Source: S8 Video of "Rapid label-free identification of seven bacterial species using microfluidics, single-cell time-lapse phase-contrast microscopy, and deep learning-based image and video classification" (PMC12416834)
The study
The authors film live bacteria in the narrow traps (about 1.5 µm wide, one column of cells) of a "mother machine" microfluidic chip and train neural networks to name the species from phase-contrast images alone.

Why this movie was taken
To show the altered images used to test which kinds of image information the networks use. One trap is shown three times, side by side. Left: "Mean", every pixel replaced by the average of its row. Middle: "Mask", the output of a segmentation model (yellow, pixels called bacteria; dark, background). Right: unmodified phase contrast. There is no fluorescence; colours are the Viridis map of grey values (dark blue low, yellow high). By chip design a physical stop is at the top of the trap and the other end opens to a medium channel; the crop shows only part of the trap. The species is not stated (one of seven, rods or cocci). Dataset frames are 2 min apart; the movie has 35 frames, no printed clock or scale bar.

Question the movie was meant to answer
What can be seen of the cells over time in each version of the images?

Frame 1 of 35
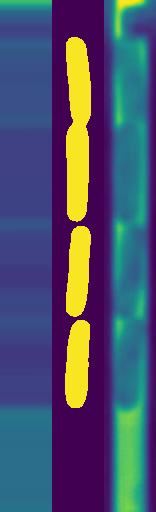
A short file of rod-shaped bacteria occupies the trap, with room left to grow. Cells are held between the physical stop and the opening to the medium channel, which supplies nutrients by diffusion. In such chips, each rod typically takes up nutrients, builds new envelope, elongates and divides across its middle; because the far end is blocked, growth pushes its neighbours toward the opening, where surplus cells are washed away. Nothing is labelled: dense cytoplasm retards light more than medium does, so the cells appear darker than the empty stretch beyond the last one.

The experiment asks how much of this biology survives when the images are degraded. The mask keeps outline, length and arrangement but discards internal texture; row averaging keeps only the density profile along the trap, so mainly cell ends and junctions.

At present there are four rod-like bodies, each roughly four times longer than wide, which argues against a coccus. The two nearest the stop are joined at a narrow waist in the mask. They may be sisters finishing septation, or separate cells that touch and were merged by segmentation; phase contrast shows a boundary there but cannot settle it. The other two are separate, slightly tilted, with rounded poles. Growth cannot be judged from one frame.

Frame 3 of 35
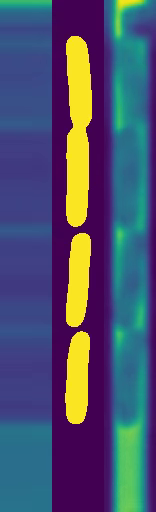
The bacteria are growing, each adding to its length while the blocked end forces the extra length toward the opening. Displacement builds along the file: the junction nearest the stop barely moves, each later junction moves farther, and the outermost pole advances most. This cumulative pattern points to elongation throughout the column rather than a file simply sliding out. Cell width hardly changes, as expected if new envelope is inserted mainly along the rod's length; the insertion itself is invisible here.

The column lengthens by about 4–5% over two frame intervals. If these are 2 min apart, the cells would double in roughly an hour, a rough estimate because a few mask pixels matter. The second step looks larger, but a slightly wider gap between the middle cells suggests some shifting contributes.

No cell divides. The waist near the stop persists without clearly narrowing, so sisters versus touching neighbours remains unresolved. Row averaging still records growth, as the cell-to-medium boundary moves outward.

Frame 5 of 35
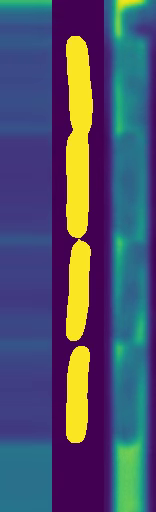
The bacteria keep elongating at nearly the same pace, about 5% over two intervals, which again suggests a doubling time near an hour if frames are 2 min apart. Each of the four rods lengthens by roughly 5–8% in the mask, without obvious widening, so steady envelope synthesis along the cell length probably accounts for the outward push. The rod nearest the stop also grows, although it looks paler in phase contrast. Light from the stop could cause that, so paleness alone does not mean a sick cell.

The waist near the stop becomes slightly wider, whereas a closing septum should narrow it. This favours two touching cells merged by segmentation, though it does not exclude recently separated sisters. The gap between the middle cells almost closes in the mask while phase contrast hardly changes there, so my earlier inference of shifting from that gap was weak. No division is visible.

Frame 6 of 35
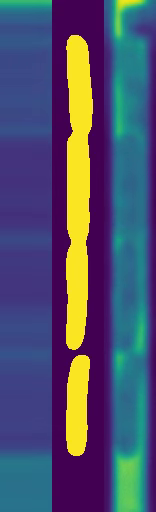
The rods keep elongating and pushing toward the opening. The file gains about 3–4% in this single interval, a little more than the earlier average. The junction nearest the stop moves least and the outermost pole most, again the pattern of growth all along a blocked file. The third rod appears to lengthen most, but its inner end is now hard to place, and one interval is too short to claim faster growth.

The third rod's inner pole swings across the trap by about a fifth of a cell width and comes into line with the second rod, while its outer pole stays offset beside the outermost rod. Growth pressure probably pushed the pole off its neighbour's shoulder. The bright medium notch beside that junction dims as the pole moves into its place.

The two rods now merge in the mask, but the cells have not fused. They were separate before, and phase contrast still shows a faint boundary between them. Since touching cells can evidently produce a waist like the one near the stop, that waist is weaker evidence for septation. No division is visible, and the outermost rod remains separate.

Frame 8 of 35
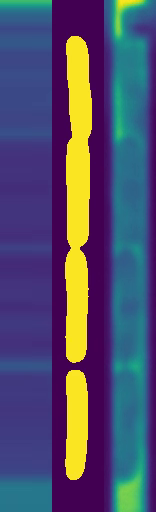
The two rods nearest the opening straighten and come into line while the column keeps growing. Earlier their facing poles sat offset, with medium wedged diagonally on opposite sides; now they meet end to end, with a small bright pocket of medium on each side. Most of this happens in the first interval. Growth pressure probably let one pole slip off its neighbour's shoulder. End-to-end poles need more trap length, so part of that interval's push is rearrangement. The column lengthens by about 5–6% overall, with similar advance in the second interval when little realigns, so elongation still dominates. The outermost rod gains most, while the second barely lengthens in the mask, though its ends are hard to place.

The junction between the second and third rods pinches sharply and shows a clearer rounded pole in phase contrast. This is not septation: they were already separate. The waist nearest the stop has not narrowed, and no rod divides.

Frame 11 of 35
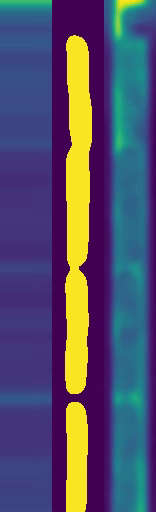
The bacteria keep elongating, and their combined growth now carries the outermost rod's far pole out of view toward the opening. The cell has not been washed away: its body still fills the trap to the edge of the crop, but its full length can no longer be measured. Row averaging likewise loses its cell-to-medium boundary and now registers growth only through the outward drift of junction bands.

The three inner rods each lengthen by about 9–10% over three intervals, fairly steadily and without clear widening, giving a doubling time nearer 45 min if frames are 2 min apart. The second rod keeps pace, so its apparent lag earlier was probably uncertainty in placing its ends.

The junctions do not progressively narrow or separate. Phase contrast shows a pale patch at one side of the third rod near mid-length, and its mask edge is slightly uneven there. This could be early constriction before septation, but the change is only a pixel or two, so division is not yet established.

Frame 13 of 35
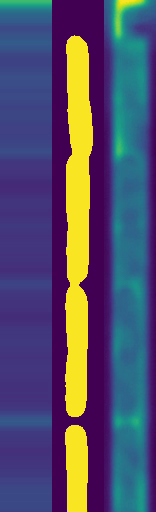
The bacteria keep growing at a steady pace, and each new increment carries the file farther toward the opening. The three fully visible rods lengthen together by about 6–7% over two nearly equal intervals, so a doubling time near 45 min still fits if frames are 2 min apart. The first rod's inner pole stays at the stop while successive junctions advance by growing amounts, so all three contribute.

The pale patch beside the third rod moves outward with it, keeping its relative position slightly stopward of mid-length. It therefore belongs to the cell rather than the trap wall. The second rod now has a faint pale spot and shallow mask notch on the same side near its middle. Both could be early division constrictions, but slight bending against the wall would also leave one-sided gaps, and neither deepens clearly.

The mask bridge between these rods thins and then thickens again, which is segmentation flicker at touching poles. No cell divides visibly.

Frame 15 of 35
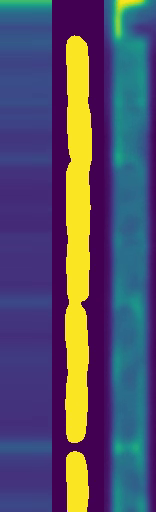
The bacteria keep elongating without completing a division. The three rods nearest the stop gain about 7% together, nearly equally in each interval, so a doubling time near 40–45 min still fits if frames are 2 min apart. The second rod seems to gain most, but its ends lie in merged mask junctions, so this difference is weak.

Cells now seem to be preparing to divide. The first rod gains faint pale spots facing each other across mid-length, with only a shallow mask indentation and a weak new band in the row average. Shallow indentations persist close to the middle of the second and third rods, and row averaging shows a faint paler band in the second. As the outermost rod is carried outward, it briefly shows narrowing on both sides, roughly half a neighbour's length from its inner pole, before that region leaves view. Two-sided narrowing fits a septal constriction, where the divisome would draw the envelope inward, better than bending does, but in the outermost rod's mask it appears in only one frame at the crop edge.

The first rod's outer end lies closer against its neighbour, and the pale wedge beside it dims, probably because their poles are realigning under growth pressure.

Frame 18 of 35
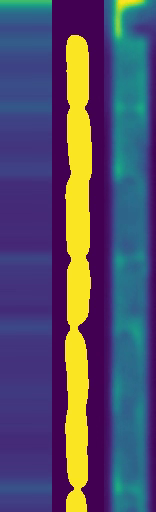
The bacteria are now dividing: the first and second rods are constricting at mid-length while still elongating. A neck forms on both sides of each cell, appearing in the first rod, where the paired pale spots lay, and in the second about one frame later. Both deepen progressively to roughly two-thirds of cell width, and phase contrast gains paired bright patches where medium fills the furrows. Constriction from both sides at mid-cell fits a divisome drawing the envelope inward and building a septum, and makes bending unlikely for these two. Neither neck closes, so daughter separation is not established.

The third rod lags. It has a shallow, broad two-sided waist near its middle, although its older pale patch lies stopward of it and may still reflect bending.

The three rods together lengthen by about 10% over three intervals, so growth has not paused. Row averaging captures division as new pale bands at the two necks. The outermost rod merges with the third only in the mask; phase contrast keeps their boundary.

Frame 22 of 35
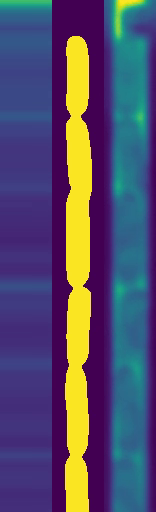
The third rod now joins the other two in dividing, so all three in the file are constricting, slightly out of step. Its broad waist sharpens into a two-sided neck at mid-length, narrowing from about three-quarters to just over half of cell width. Medium fills the new furrows as paired bright patches, and row averaging gains a faint band there. Constriction centred between the poles fits a divisome building a septum.

The first rod's neck changes little at first, then narrows to under half of cell width. The second's drops to about a third, rebounds past half, then narrows again. A septum should not reopen, so this is probably segmentation flicker, perhaps with daughter poles shifting. Daughter separation remains unproven.

Growth continues during constriction: the first two rods together gain about 13% over four intervals, still fitting doubling in about 45 min. This carries the outermost rod from view, after the mask briefly shows it as a separate cell, and then the third rod's outer pole.

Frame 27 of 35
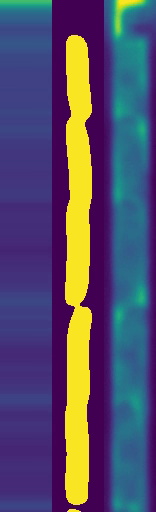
The first two rods have now almost certainly divided, because their daughters behave as separate bodies. In the first interval the first rod's halves tilt and their new poles slip off line; the column outward of them falls back slightly toward the stop, as expected when poles slide past each other under compression. The second rod's daughters then do the same more gradually, leaving medium in diagonal pockets on opposite sides. A shared septum would resist such offset. The first neck's widening in the mask is therefore overlapping poles, which supports the pole shifting suggested earlier.

The third rod's daughters part in the mask, rejoin, then part again, so separation there is probable but less secure.

After the setback, growth continues at about 3% per interval, so the daughters elongate without an obvious pause. Tilted junctions blur the row-averaged bands, and the mask now joins daughters of different mothers, where phase contrast still shows curved boundaries.

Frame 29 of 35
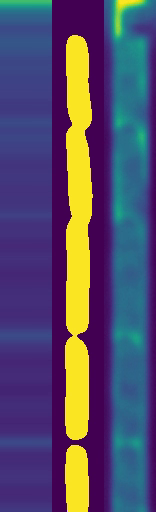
The second rod's daughters have now slipped back into line, reversing their earlier sideways offset. Their facing poles first part completely in the mask, then meet tip to tip across a thin bridge, while the diagonal pockets of medium become two small ones at nearly the same level. Such free movement of two rounded poles strengthens the case that this division is complete; the bridge probably marks touching poles, not a persisting septum. The next junction outward, between daughters of different mothers, also straightens and opens in the mask.

The column up to that junction lengthens by about 11% over two intervals, well above the earlier 3% per interval. Straightening poles take up extra trap length, so growth need not have accelerated. The first rod's daughters remain tilted, although they too seem to lengthen.

The third rod's division site has been pushed out of view, leaving its separation unproven. Row averaging recovers sharper bands where poles align, so it reports cell arrangement as well as division.

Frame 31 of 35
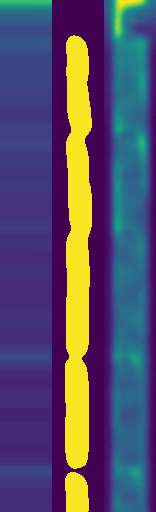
The daughters keep elongating, and growth again accounts for most of the outward push. The four fully visible cells lengthen together by about 7%, roughly 3% and then 4% per interval. That fits a doubling time near 40–45 min if frames are 2 min apart. With little realignment now, this supports reading the preceding 11% jump mainly as poles straightening.

The second mother's daughters stay in line, but the mask bridge between them widens steadily while phase contrast keeps medium on both sides, more on one. A septum should not regrow, so their separate poles are probably pressing together or slipping slightly off-axis. The next gap outward, between daughters of different mothers, remains open but narrows slightly.

The first mother's daughters remain tilted. The innermost has a shallow mid-length indentation beside a pale strip, but only on one side, so bending explains it better than septation. No cell shows a new two-sided neck, suggesting that the daughters are still elongating before another division.

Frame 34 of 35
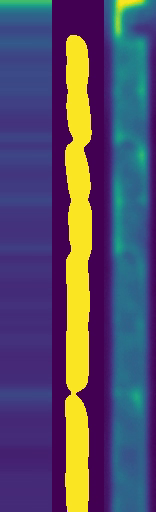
The next round of division is probably beginning while the column keeps growing. In the first mother's outer daughter, a neck develops on both sides at mid-length and narrows progressively to about three-quarters of cell width. Phase contrast gains opposing pale notches there, and row averaging a stronger band, as expected if a divisome is drawing the envelope inward. This neck reaches a similar depth about 17 frames after its mother's first did (34 min at 2 min per frame), somewhat less than the current doubling time.

Its inner sister now shows a shallower indentation on both sides at mid-length, so my preference for bending there is weakened, though constriction is still only suggestive. The second mother's daughters show no clear new neck, so the lineages are not in step.

The three innermost cells together gain about 11% over three intervals, a doubling time near 40 min at 2 min per frame. Growth pushes the fourth cell's outer pole out of view. The mask bridge at its inner pole narrows to a thin thread, after having widened earlier. A septum does not widen and narrow again, so these are probably separate poles shifting against each other.

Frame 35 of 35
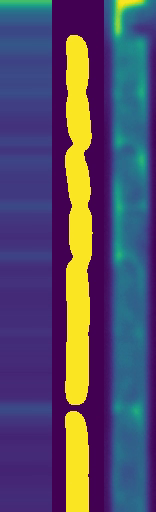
The second division round is spreading: both daughters of the first mother now appear to be constricting, with the outer one ahead. Its two-sided neck narrows further, to about two-thirds of cell width. The inner sister's mid-length waist reaches roughly three-quarters, with a clearer pale patch and a new row-averaged band, so constriction there is now more likely than bending. Neither has divided.

The second mother's inner daughter gains only a faint band near mid-length, too new to call a division site. Its outer pole parts fully from its sister in the mask, and medium lies on both sides of the rounded poles. This fits two already separate cells shifting slightly, not a septum splitting now.

The three inner cells lengthen together by about 4%, so growth continues at its earlier pace, although the apparent extra gain in the third may include pole realignment. The movie ends before this round completes.

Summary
Four rod-shaped bacteria grow in single file against a blocked end, and most of the outward push comes from their elongation. The same trap, frame for frame, appears in the study's *E. coli* video, so these are *E. coli*. Each probably inserts envelope along its length, because width hardly changes. At the dataset's 2 min per frame, the column's lengthening implies a doubling time of about 53 min at first and about 40 min at the end. The area of the mask shows a weaker trend, so tilted cells straightening may explain part of the apparent speed-up. The outermost pole leaves view by frame 11 (20 min), and that whole cell is gone by frame 20 (38 min).

Faint mid-cell spots and indentations around frames 13–15 (24–28 min) precede two-sided necks in the first two rods by frame 18 (34 min) and in the third by frame 22. This fits divisome-driven septation, though no divisome is visible. By frame 27 (52 min) the first two rods' daughters tilt and slip independently, so division there is almost certain. The third's separation remains unproven.

Daughters keep elongating, and both of the first mother's appear to constrict again by frame 35 (68 min). From the first mother's neck to the leading daughter's takes about 17 frames (34 min), somewhat less than one doubling. That round remains unfinished.

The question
The movie answers this partly. Phase contrast shows the most: growth, curved boundaries between touching cells, furrows and medium pockets (frames 8, 18, 22, 29), although it cannot show exactly when a septum closes. The mask keeps length, width, necks and tilt (frames 18, 35), but merges touching neighbours, and its bridges flicker (frames 6–13, 22–31). Row averaging loses shape and sidedness. It keeps growth through drifting bands and division through new ones (frames 11, 18, 35), but tilted junctions blur them (frame 27). Whether these remnants suffice to tell *E. coli* from the other six species cannot be judged from one trap.

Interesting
1. The first mother's daughters constrict while shorter than their mother was, whereas the second mother's inner daughter, over a third longer than they are in frame 35 and as long as its own mother at constriction, has no clear neck. It was already the longest newborn and has since added the most length. So neither one fixed division length nor one fixed added length explains these cells. *E. coli* typically adds a length independent of birth length, but that amount varies between cells (PMC6890467), and overlapping poles blur lengths here. Confidence is low: few cells, one unfinished round. Track many lineages with labelled FtsZ.

2. The cell nearest the stop is paler, but the paleness belongs to the place, not the lineage. The zone beside the stop stays equally bright from frame 5 to 35 while cells grow through it, and the first rod's outer daughter, once carried outward, is about as dark as the second rod was at the same place (frames 8 and 29). Light from the stop or local focus therefore explains it better than lower cell density. I trust the pattern well, the exact cause less. Test with an empty trap, focal stacks and quantitative phase imaging.

3. New daughters slip sideways, with a brief fall back of the column, and one pair later realigns. Compression may offset poles after septation, perhaps even helping to detach them. The slipping is fairly certain, but help with detachment is a guess. Compare trap widths, using a membrane dye to time septum closure.

